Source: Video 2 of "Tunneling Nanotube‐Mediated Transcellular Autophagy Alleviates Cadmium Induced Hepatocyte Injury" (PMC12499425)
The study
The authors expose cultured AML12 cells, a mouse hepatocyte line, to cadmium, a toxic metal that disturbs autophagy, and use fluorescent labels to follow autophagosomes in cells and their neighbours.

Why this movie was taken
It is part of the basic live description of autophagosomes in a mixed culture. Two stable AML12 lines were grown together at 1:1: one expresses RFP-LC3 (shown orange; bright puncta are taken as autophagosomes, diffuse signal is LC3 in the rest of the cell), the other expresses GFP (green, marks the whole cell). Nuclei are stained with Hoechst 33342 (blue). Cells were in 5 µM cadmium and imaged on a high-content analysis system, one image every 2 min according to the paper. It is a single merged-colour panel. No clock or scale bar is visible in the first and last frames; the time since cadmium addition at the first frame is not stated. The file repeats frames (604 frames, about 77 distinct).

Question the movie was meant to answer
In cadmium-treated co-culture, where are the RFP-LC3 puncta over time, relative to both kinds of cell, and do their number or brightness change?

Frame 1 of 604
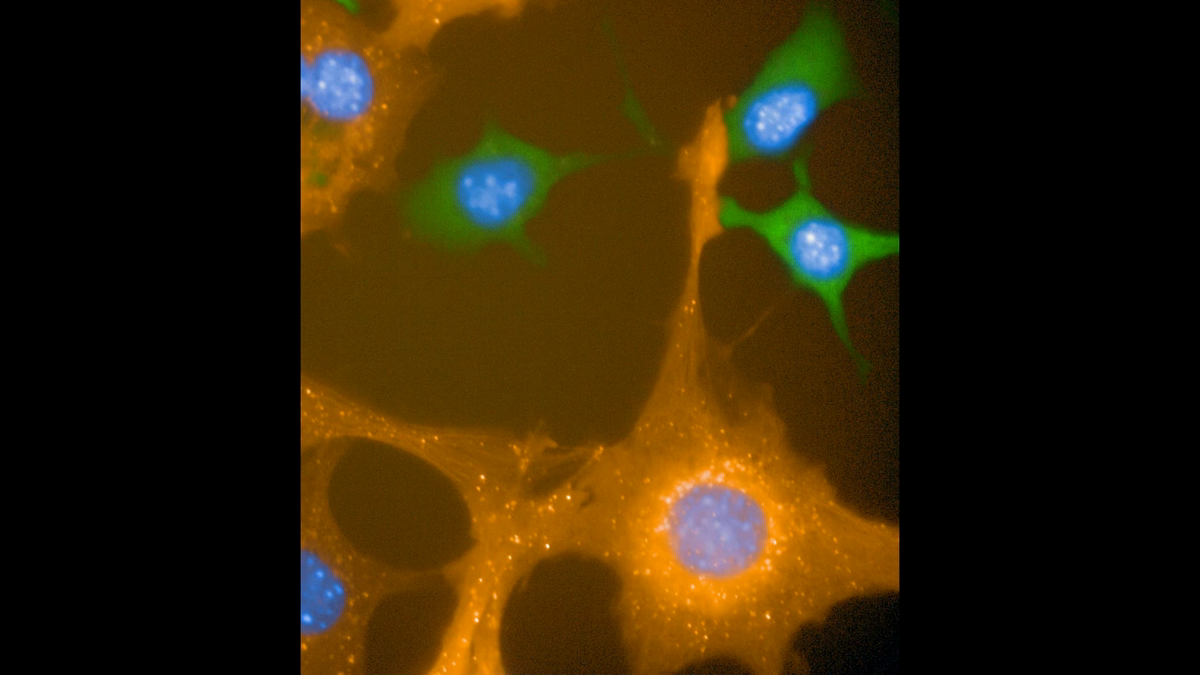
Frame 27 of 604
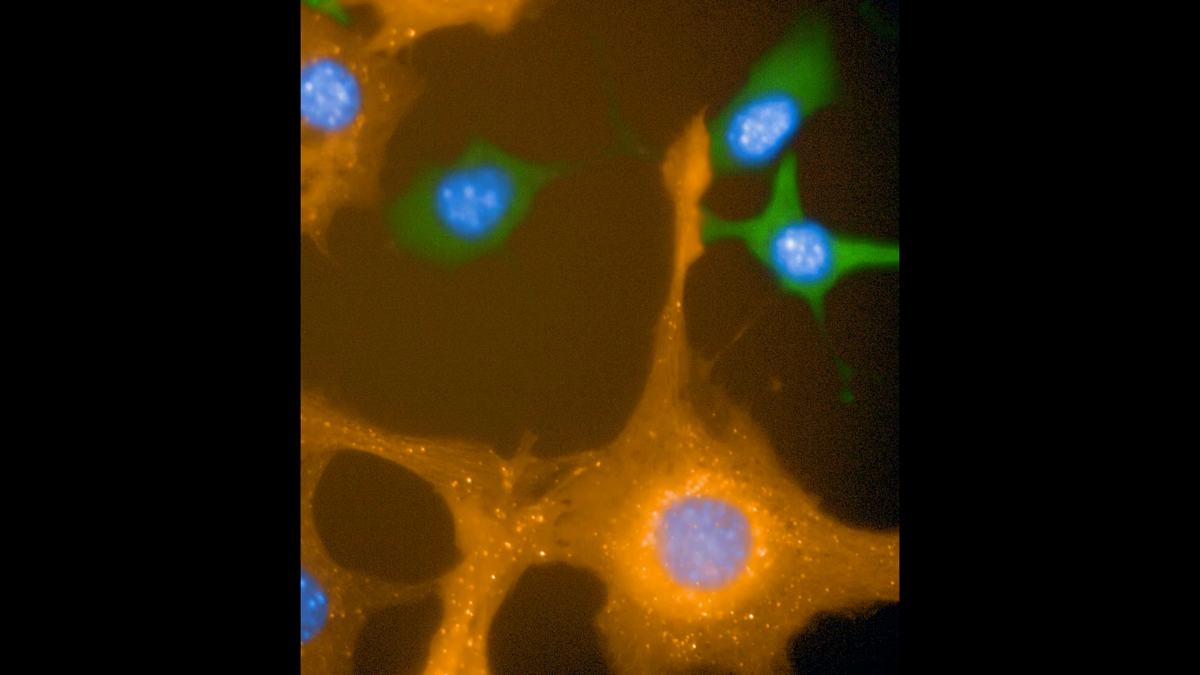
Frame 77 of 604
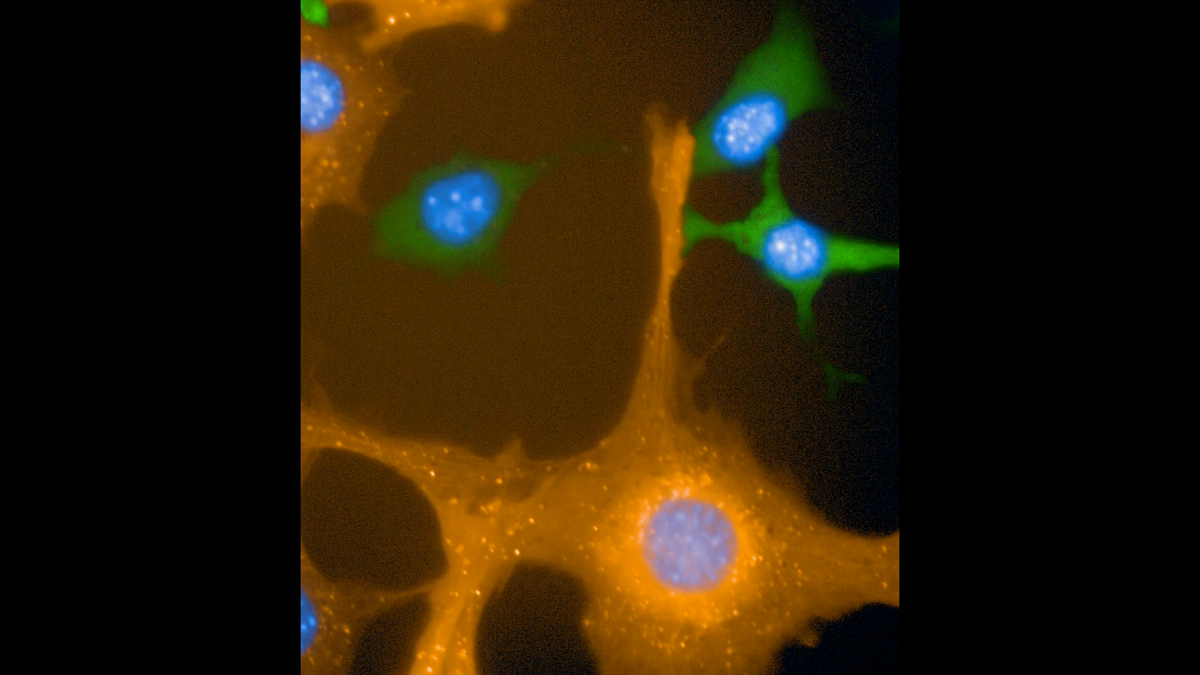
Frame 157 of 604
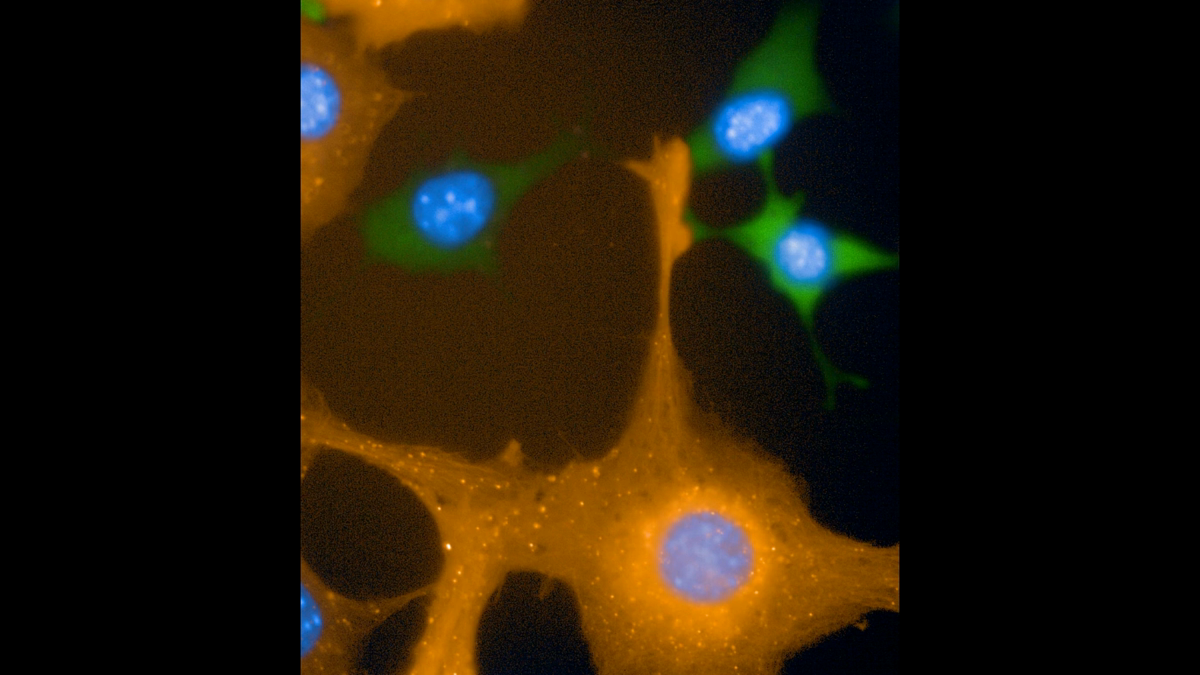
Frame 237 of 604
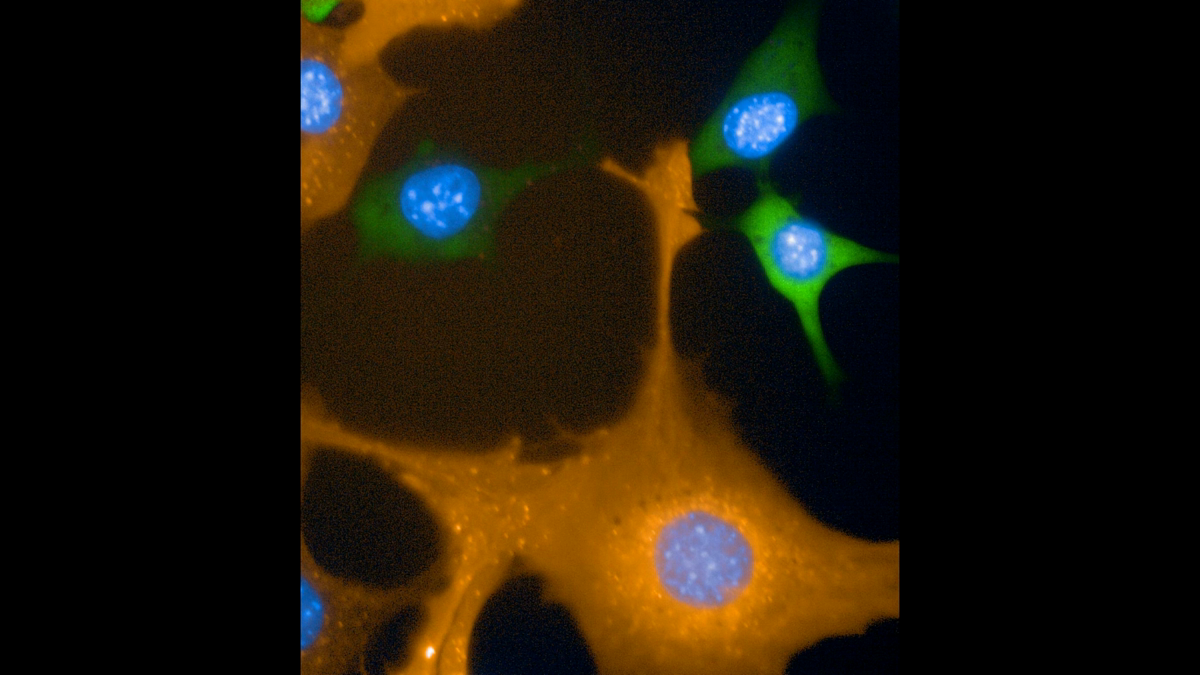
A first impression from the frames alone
Faint RFP-channel specks travel from the process tip to the nucleus of a GFP cell. Seen in frames: a faint RFP-channel speck sits near the process tip in frame 1. It nears the cell by about 157. One speck leads and others follow down the process by 237-307, and several lie beside the nucleus by 324-387 and stay with the cell. Established knowledge: endosomes, lysosomes and autophagosomes move inward along microtubules. Inference: the cell is carrying cargo, possibly taken up from the RFP-LC3 line. The specks are much dimmer than donor puncta and, per the earlier notes, also show in the Hoechst channel, so autofluorescent lysosomes are a strong alternative. The first speck was present before the RFP-LC3 side branch grew toward this process, so that branch did not deliver it during the movie.

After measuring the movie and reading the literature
Faint red-and-blue specks move inward in one cell
In one green cell, faint specks that the paper presents as autophagosomes received from a neighbour do travel down a thin arm to the nucleus, but most also show in the blue DNA-dye channel and the lead one was already at the arm's far end when filming began, so the movie does not show where they came from.

The deciding controls are absent: there are no GFP-only cultures, no Hoechst-free cells and no lysosome marker in this movie. What follows concerns one cell in one movie.

The specks are real. The isolated GFP cell has a thin process pointing at an RFP-LC3 cell. A faint speck sits near its tip in the first image. It stays 169-179 px from the nucleus until frame 77, then moves in, to 79 px at frame 247. It beats its surroundings in red in 24 of 25 images and in blue in 23 of 25. Others follow and gather beside the nucleus. Red detections coincide with gaps in GFP in 166 of 202 cases, so most are vesicles inside the cytoplasm.

The first reader's worry about the Hoechst channel holds up, though not for every speck. Blue exceeds threshold in 110 of 202 detections (25 of 67 early, 85 of 135 later), against 5 of 93 for RFP-LC3 fragments on a nearby branch. In paired images at matched red contrast, the specks are bluer than the branch in 23 of 24 and than donor puncta in 39 of 40. Yet 36 of 202 have no blue at all. Blue, GFP-excluding spots also occur in the other two GFP cells, which fits lysosomes; that is inference. But blue spots there rarely show red (25% early, 2% late, against 65-82% here), so broad autofluorescence alone is not enough, and RFP cargo remains possible.

Origin was not filmed. The later side branch is ruled out for the lead speck. The RFP-LC3 cell body lies only 24-29 px away in frames 1-77, so earlier delivery stays open.

Near the nucleus, red spots fall from 4.9 to 1.8 per image while blue stays near 4. Of 5 tracks that begin red, 3 lost red while blue held and 2 gained red. Degradation, bleaching and display drift (background red 86 to 8) cannot be separated.

The source paper shows this speck in Figure 1C as a transferred autophagosome that disappears. Figures 2, 3, 5 and 8 give other evidence for transfer, which this movie does not contradict. Mixed LC3 and LAMP1 vesicles moving between cells are already known (PMC5400557). What remains is a caveat on one live example: the inward movement is published and ordinary, and the speck's source and identity are undecided.

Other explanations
1. Transferred RFP-LC3 autophagosomes, not yet fused (paper's reading): about 25%. For: red signal, more than in the other GFP cells; RFP cell 24-29 px away in frames 1-77; specks with no blue exist (36 of 202); other experiments in the paper. Against: blue in most later specks; 0 crossings seen in this movie.
2. RFP cargo already in recipient lysosomes: overlaps the best explanation. Fits red plus blue plus GFP exclusion. Red fading with blue kept in 3 of 5 tracks fits; the 2 of 5 that rose do not. Tracks were chosen by blue, which biases blue to look steady.
3. Delivery by the side branch growing at about frames 147-307: rejected for the lead speck only, which was present earlier and moves away. Not tested for the others.
4. Colour-conversion crosstalk: unlikely; similar red fragments give blue in 5 of 93. These are only a few objects on one branch.
5. Extracellular debris: unlikely for specks with GFP holes.
6. Bleaching, focus or display drift behind the fading: open. Background red 86 to 8, blue 0 to 17. Donor contrast holds (19.2, 16.7, 18.7), but donors can renew RFP-LC3.

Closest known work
Nearest: PMC12499425 (source, opened): same speck in Figure 1C, read as a transferred autophagosome that is degraded. Left as new: only the blue signal, its presence from frame 1, and blue spots outlasting red.
PMC5400557 (opened, passages): LC3B+LAMP1 vesicles move one way inside nanotubes between carcinoma cells, so mixed autophagic/lysosomal cargo in transit is already known; there both labels are expressed proteins.
PMC13325970 (opened, passages): lysosomes pass between osteocytes and fuse with recipient autophagosomes; opposite cargo.
PMC13030966, PMC10917768 (abstracts only): MitoTracker as a misleading transfer label; same type of caveat.
PMC6392149 (abstract only): photoconverted Hoechst gives false green signal; different colour and setting.

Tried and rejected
Automatic tracking of the lead speck drifted onto noise and the orange branch, so anchors were placed by hand. Supplemental Video 1 as a blue control: clipped, uninformative. Early red counts near the nucleus (9.7 per image) have low contrast and no blue on average (-0.3), probably include texture, and were not used as evidence of loss. Red peaks in the other GFP cells after image 20 are mostly not holes (11 of 189) and were not treated as vesicles. Blue linking gave 237 mostly short tracks, 28 of 5+ images; links may swap neighbours. Searches found no direct paper on Hoechst in lysosomes of live cells.

